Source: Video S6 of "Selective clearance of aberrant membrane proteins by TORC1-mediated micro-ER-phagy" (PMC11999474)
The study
The authors ask how yeast cells deal with misfolded or excess ER membrane proteins under different stresses, including rapamycin, which mimics nutritional stress by inhibiting TORC1, and film live cells by time-lapse 3D confocal microscopy.

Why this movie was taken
It is probably the no-rapamycin condition for doa10Δ vps27Δ cells, which lack the ubiquitin ligase Doa10 and the ESCRT subunit Vps27, for comparison with the same strain after 30 min of rapamycin and with doa10Δ atg1Δ cells. Magenta is FM4-64, marking the membrane of the vacuole (yeast lysosome); green is Deg1-Vma12-GFP, a misfolded ER membrane protein. It is a 3D reconstruction of three time points 5 s apart (printed 0 to 10 sec), alternating views with and without green. Scale bar 2 µm.

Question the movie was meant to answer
How do the vacuolar membrane and the GFP-tagged protein behave, and where is the protein relative to the vacuole, over these time points?

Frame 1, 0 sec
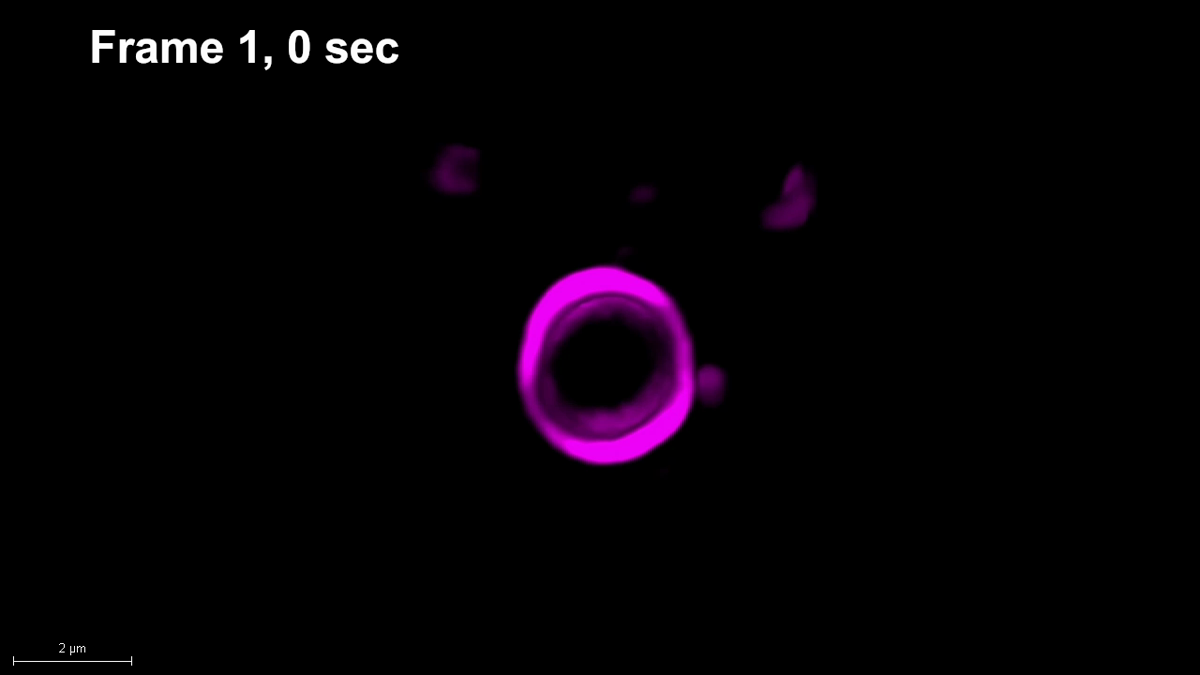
The cell's vacuole, the yeast lysosome, is at rest here as a single rounded compartment about 3 µm across, its limiting membrane outlined by FM4-64, a lipophilic dye that enters by endocytosis and ends up there. Its lumen holds proteases that destroy whatever membrane or cargo is delivered inside. Normally Doa10 recognises the Deg1 degron and ubiquitinates Deg1-Vma12-GFP for the proteasome. Without Doa10, the misfolded protein should persist in the ER, so any other clearance route becomes easier to see. TORC1 inhibition by rapamycin promotes autophagy, including microautophagy, in which the vacuolar membrane itself folds inward around cargo. In other work, ESCRT mutants including vps27Δ were impaired in rapamycin-induced microautophagy of vacuolar membrane proteins (PMC7542719), so loss of Vps27 tests whether clearance of an ER protein needs ESCRT-0 too. This cell probably shows the baseline without rapamycin.

The membrane forms a closed contour with no obvious inward fold, and the lumen lacks dye-labelled vesicles, so nothing indicates uptake under way. The rim is dimmer along two roughly opposite arcs; a paired pattern fits the orientation of the dye relative to the light better than membrane domains. A small FM4-64-positive body abuts the vacuole; it could be an endosome, perhaps the perivacuolar class E type known from vps27 mutants, or a small vacuolar lobe. The GFP channel is not displayed, so the protein's position remains unknown.

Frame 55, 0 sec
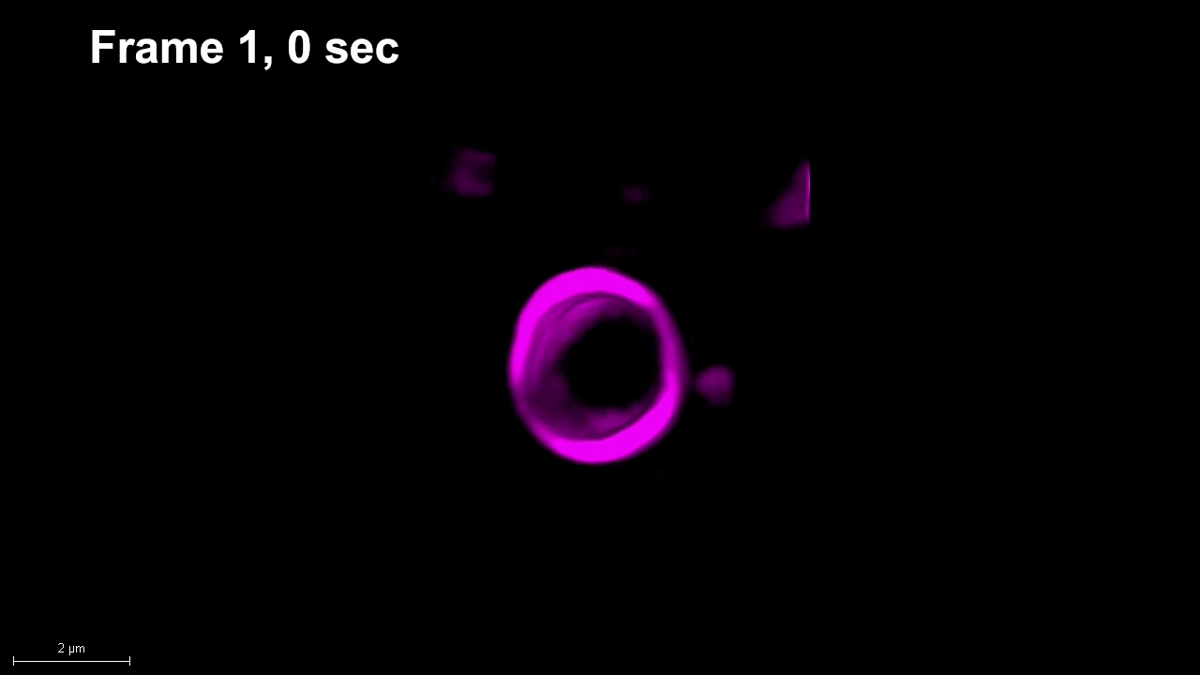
The vacuole has had no time to change, because the clock still reads 0 sec and the reconstruction is only being turned. The shifts between structures are therefore parallax, not organelle movement, but the new angle does reveal more of the vacuole's architecture. A broader stretch of its inner face comes into view, and the FM4-64-labelled membrane runs as a fairly smooth wall with no tube or pocket projecting into the lumen. That strengthens the case against a large microautophagic fold here, though the reconstruction appears open at front and back, so the vacuole's caps could be missing, and small folds could escape detection.

The small neighbouring body now shows a dark gap from the vacuole, correcting my earlier reading that it abuts. A separate endosome is thus more likely than a vacuolar lobe, although a thin, dim connection remains possible. Deg1-Vma12-GFP is still not displayed.

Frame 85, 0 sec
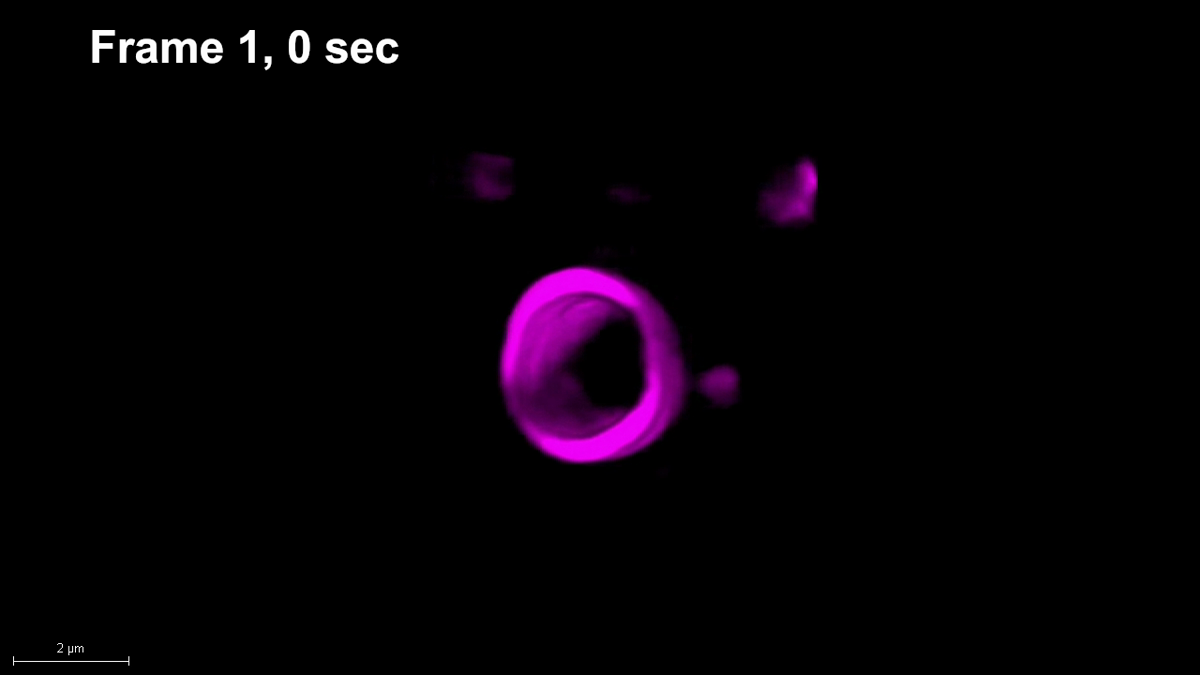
The vacuole is still being viewed at one instant, since the clock remains at 0 sec, so nothing here is membrane movement. Turning the reconstruction further exposes more of the inner wall on one side and, on the other, the outer face toward the small FM4-64-positive body. Both faces are smoothly curved, with no neck or pit where the membrane would be folding inward. A taut, rounded vacuole is what one expects when microautophagy is not strongly induced, though the faint ridges on the inner wall are too shallow to separate from the stacking of optical sections.

The small body keeps its gap from the vacuole but tapers slightly toward it, so a separate endosome remains likelier than a lobe, without excluding a thin tether. The brighter patch at the edge of the imaged volume is probably part of a neighbouring cell's vacuole. Where Deg1-Vma12-GFP sits still cannot be judged.

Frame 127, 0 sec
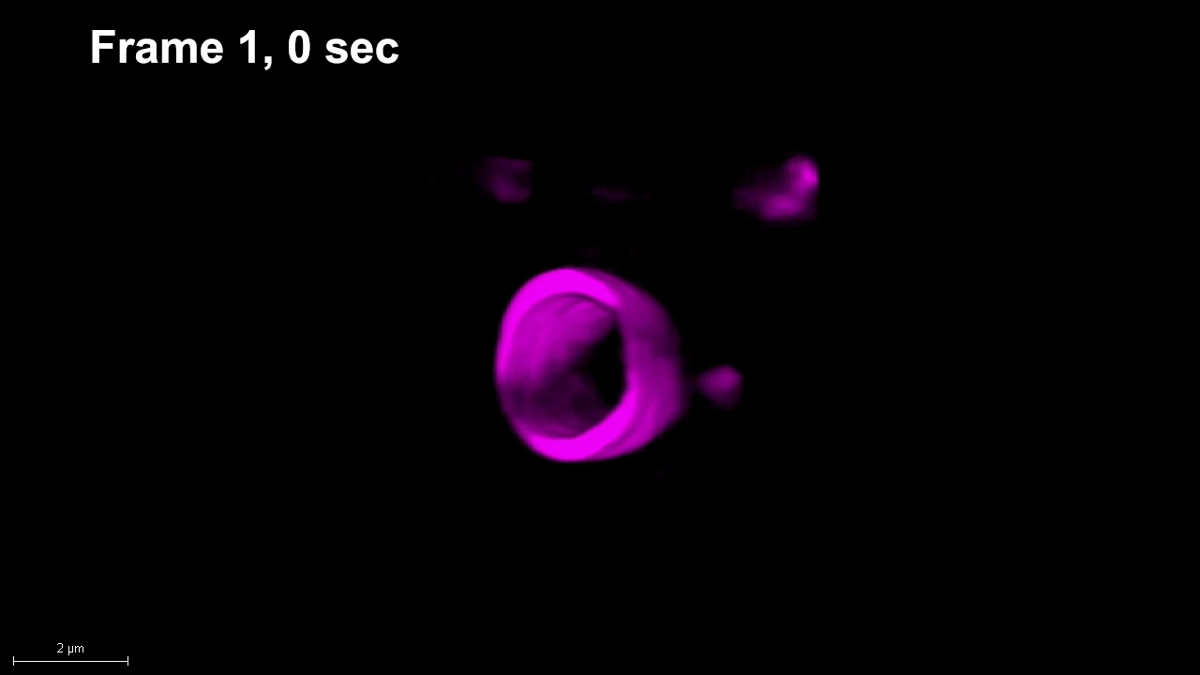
The vacuole has not changed, because this is still the 0 sec volume turned further, so the narrowing of its opening and the apparent drift of its neighbours are parallax. The turn adds a wide view of the cytosolic face of the vacuolar membrane, the side from which a microautophagic pocket would start. FM4-64 shows that face bulging outward without a visible pit. Its slightly angular profile and shallow streaks could be gentle contouring against neighbouring organelles, but stacked optical sections would give the same look.

The inner wall passes from a brighter to a dimmer sector, and the dimmer sector runs inward from one of the rim's two dim arcs, so it is probably part of the same dye-orientation pattern. The notch-shaped dark area beyond it is probably where the far cap is poorly captured; a dye-poor membrane domain is possible but unsupported by one time point.

The small FM4-64-positive body still tapers toward the vacuole, with a very faint haze between them, so the endosome reading stands but a thin connection remains open. Deg1-Vma12-GFP is not yet displayed.

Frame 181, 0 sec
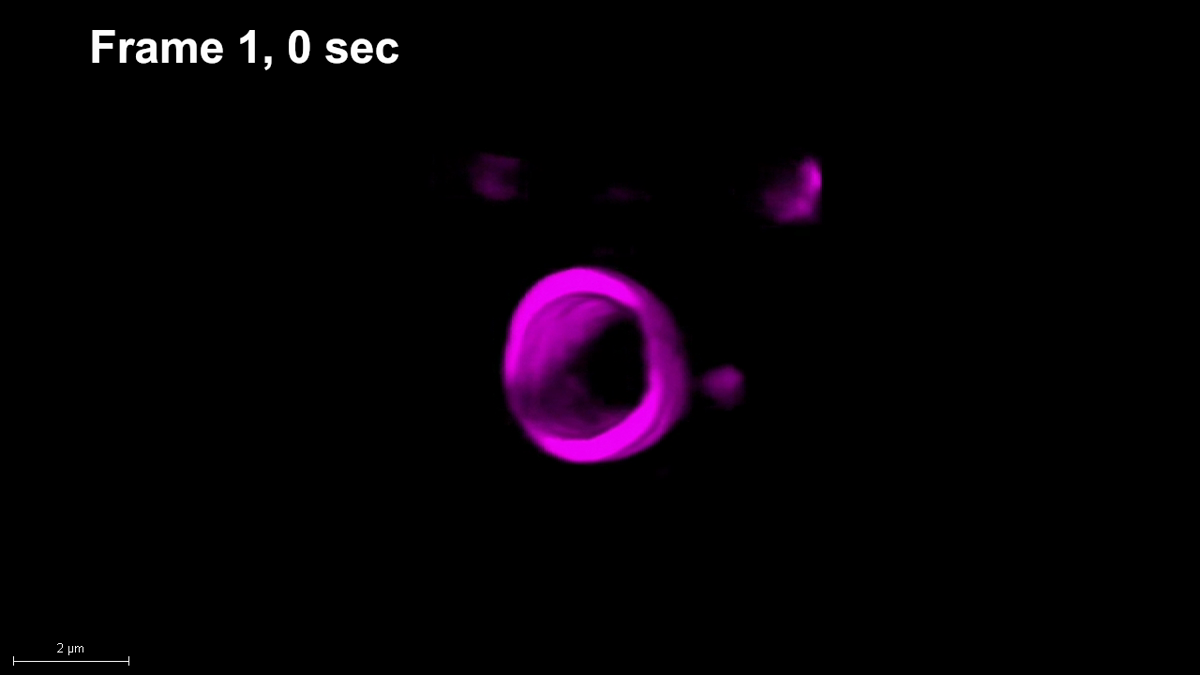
The vacuole shows no biological change, because the clock still reads 0 sec and the same volume is now being turned back toward a more end-on view. Less of its cytosolic face shows and the view through the lumen widens.

The turn does help with the dark area inside. It broadens and changes outline with the angle, as expected if we are looking through a poorly captured far cap. That makes the dye-poor membrane domain I raised earlier still less likely. No FM4-64-labelled vesicle or tube crosses the part of the lumen now open to view, so there is still no sign of a large microautophagic body, although an unlabelled or very small one would be missed.

The small FM4-64-positive body keeps its dark gap and its taper toward the vacuole, which adds nothing new on endosome versus tethered lobe. Deg1-Vma12-GFP is still not displayed, so whether it sits in ER beside the vacuole or inside the lumen remains open.

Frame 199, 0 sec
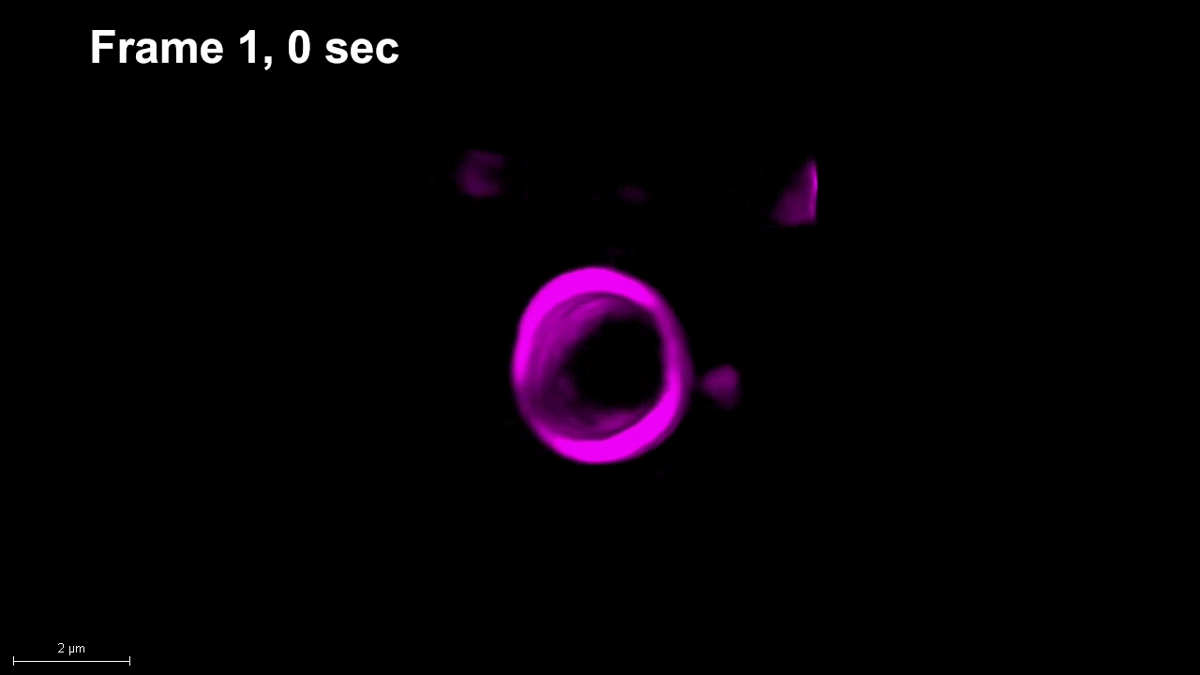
The vacuole is unchanged, because the clock still reads 0 sec and the same volume is simply turning further toward an end-on view. The dark area inside grows from a notch into a nearly round opening centred in the FM4-64-labelled wall. That is what a missing far cap should look like when viewed along the vacuole's axis, so a real dye-poor membrane domain now has little support.

With the line of sight running through the lumen, no labelled vesicle or inward tube stands in it. This agrees with a vacuole that is not forming a large microautophagic pocket, though the uncaptured caps could still hide one.

The gap between the small FM4-64-positive body and the vacuole narrows with this turn, so their apparent contact depends on viewing angle, and a separate endosome remains the likelier reading. Deg1-Vma12-GFP is still not displayed, so nothing can be said about its position.

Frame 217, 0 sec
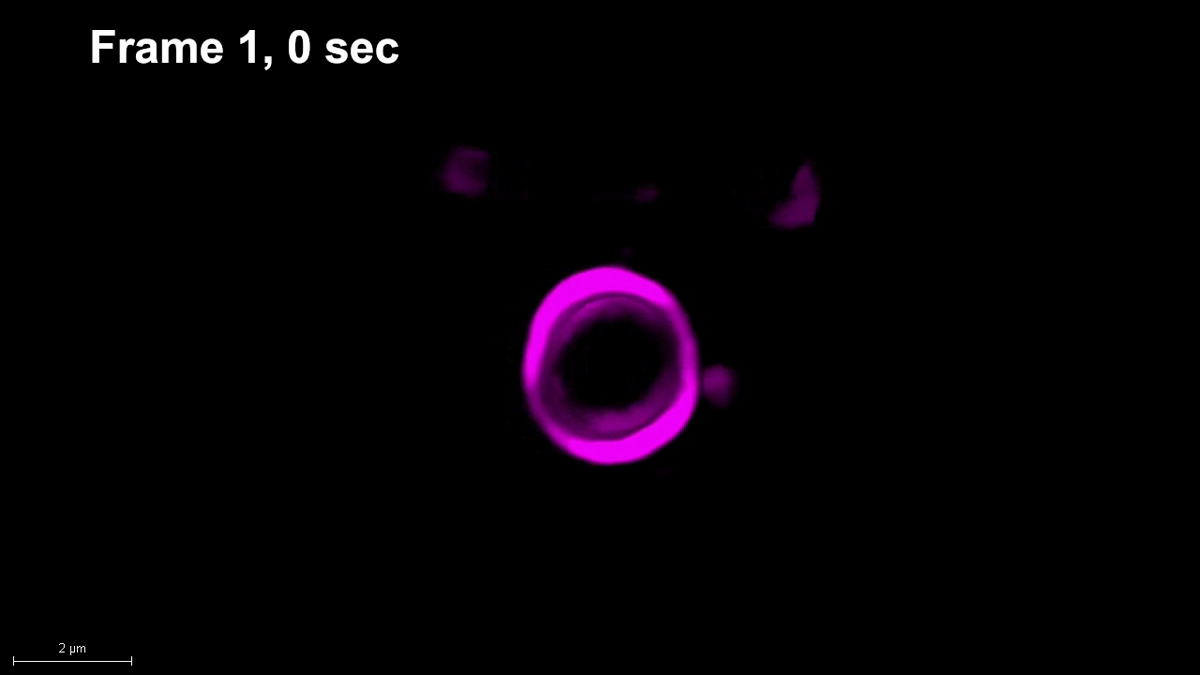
The vacuole is still caught at the same instant, with the clock at 0 sec, and the reconstruction has now turned almost to look straight down its axis. The FM4-64-labelled wall surrounds the lumen as a near-even ring, and the inner face that looked much broader on one side now shows about equally all round. That earlier asymmetry therefore came from the viewing angle rather than from membrane bulging into the lumen. No labelled pocket or vesicle interrupts the ring, consistent with a rounded vacuole that is not taking up a large piece of membrane, although the poorly captured caps remain unchecked.

The small FM4-64-positive body now looks rounder and almost touches the vacuole. Its taper fades with the turn, so I gave that shape too much weight as a hint of a tether. It is probably an endosome lying close to the vacuole, but this dye cannot settle its identity. Deg1-Vma12-GFP is not yet displayed.

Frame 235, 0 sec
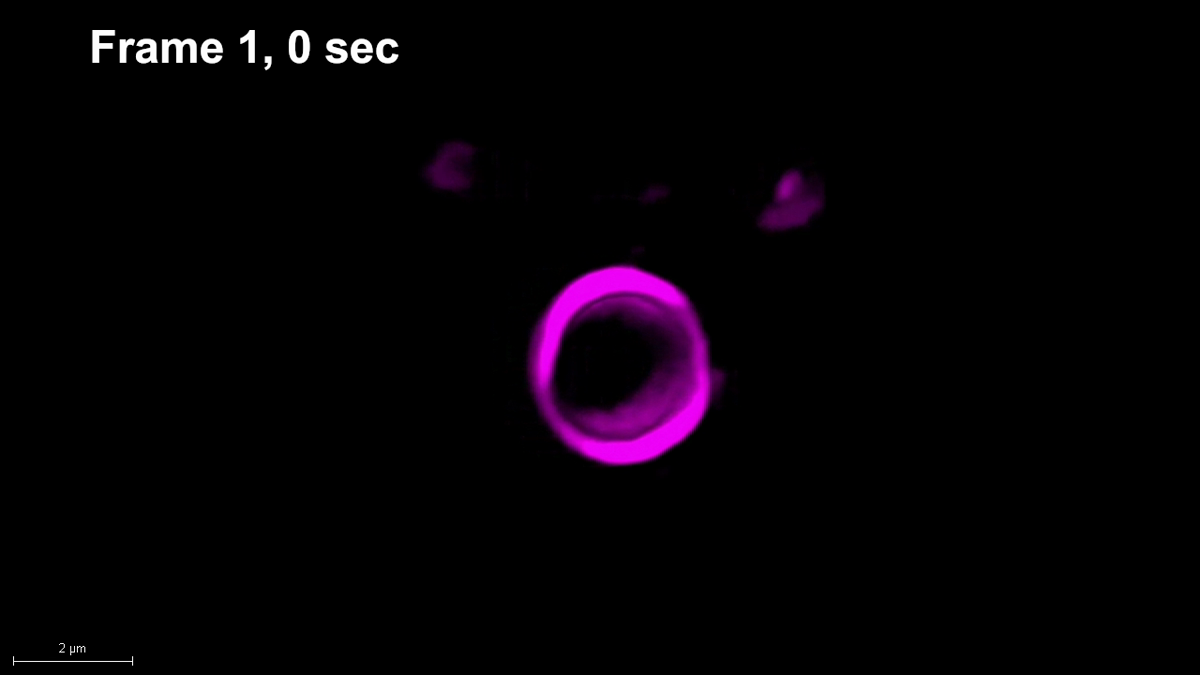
The vacuole has not changed. The clock still reads 0 sec, and the reconstruction has turned past the end-on view, so the small FM4-64-positive body is slipping behind the vacuole's rim rather than fusing with it. Endosome-vacuole fusion would also make such a body disappear, but it cannot be happening within a single time point. The way the rim covers it places the body beside a deeper part of the vacuole, so the near-contact I described last time was at least partly overlap in projection and says little about their true separation.

The turn also exposes the inner wall on the side facing that body. FM4-64 shows a broad, graded surface there with no tube or pocket entering the lumen, so the nearby compartment is not visibly being drawn in by microautophagy. The dark opening shifts to the opposite side, as expected for a missing far cap. Deg1-Vma12-GFP is still not displayed.

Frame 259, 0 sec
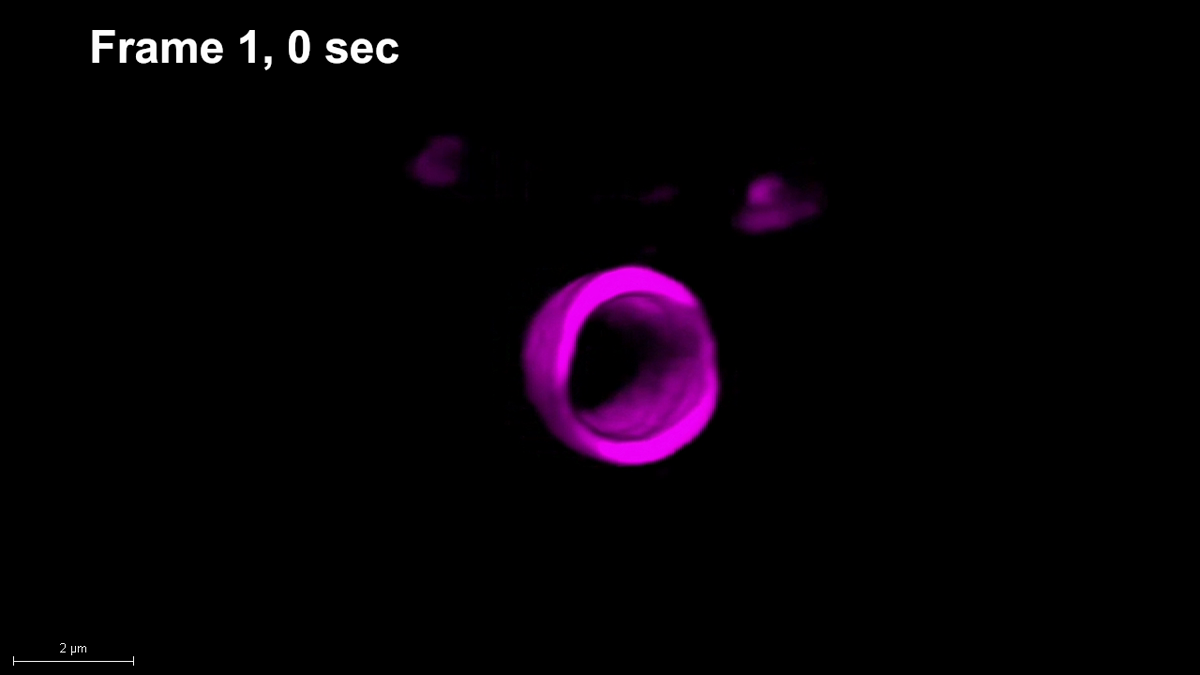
The vacuole is unchanged at 0 sec, but the continuing turn brings out the part of its cytosolic face opposite the small FM4-64-positive body, which had been hidden. That face is smooth and convex, without a pit or neck. With both flanks now seen from outside, a large microautophagic pocket starting from the side walls looks unlikely, which leaves mainly the poorly captured caps.

The small body has disappeared completely behind the vacuole, as expected from the overlap described last time. The inner wall nearest to it carries faint curved streaks but no tube or vesicle entering the lumen. The rim on that side has a dimmer stretch, slightly flattened. The dimness is one of two opposite dim arcs, and another cell of this study dims along the same axis, so FM4-64 orientation relative to the light is its likely cause rather than contact with an organelle. The flattening is a separate matter: an unlabelled neighbour such as the nucleus or ER could press there, but nothing shown here reports it. Deg1-Vma12-GFP is still not displayed, so its location remains unanswered.

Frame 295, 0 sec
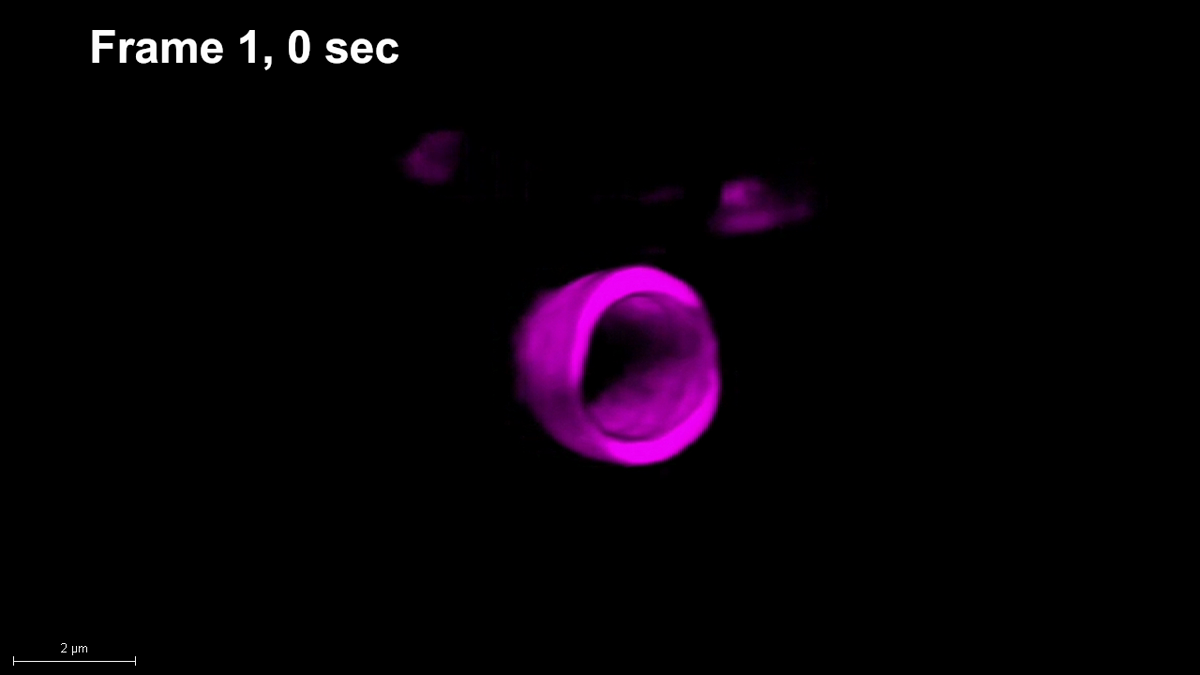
The vacuole is still the same 0 sec volume, so its wider flank and narrowing opening come from turning the view rather than from swelling or constriction. The turn exposes more of the cytosolic face opposite the small FM4-64-positive body, including its deeper part. That membrane stays convex, with no pit or neck, which extends the case against a large microautophagic pocket on this side. A slight shoulder near its deep edge could be a small outward bulge or contact with an unlabelled organelle, but blurring along the optical axis could produce it too.

The dimmer, flattened stretch of rim stays at about the same place as the angle changes, so it belongs to the recorded volume. That is what dye orientation, fixed when the volume was recorded, would also give, so the dimness lends no support to an organelle contact; only the slight flattening leaves that question open. The inner wall next to it shows only shallow streaks, with no tube entering the lumen. The small body remains hidden, and Deg1-Vma12-GFP is still not displayed.

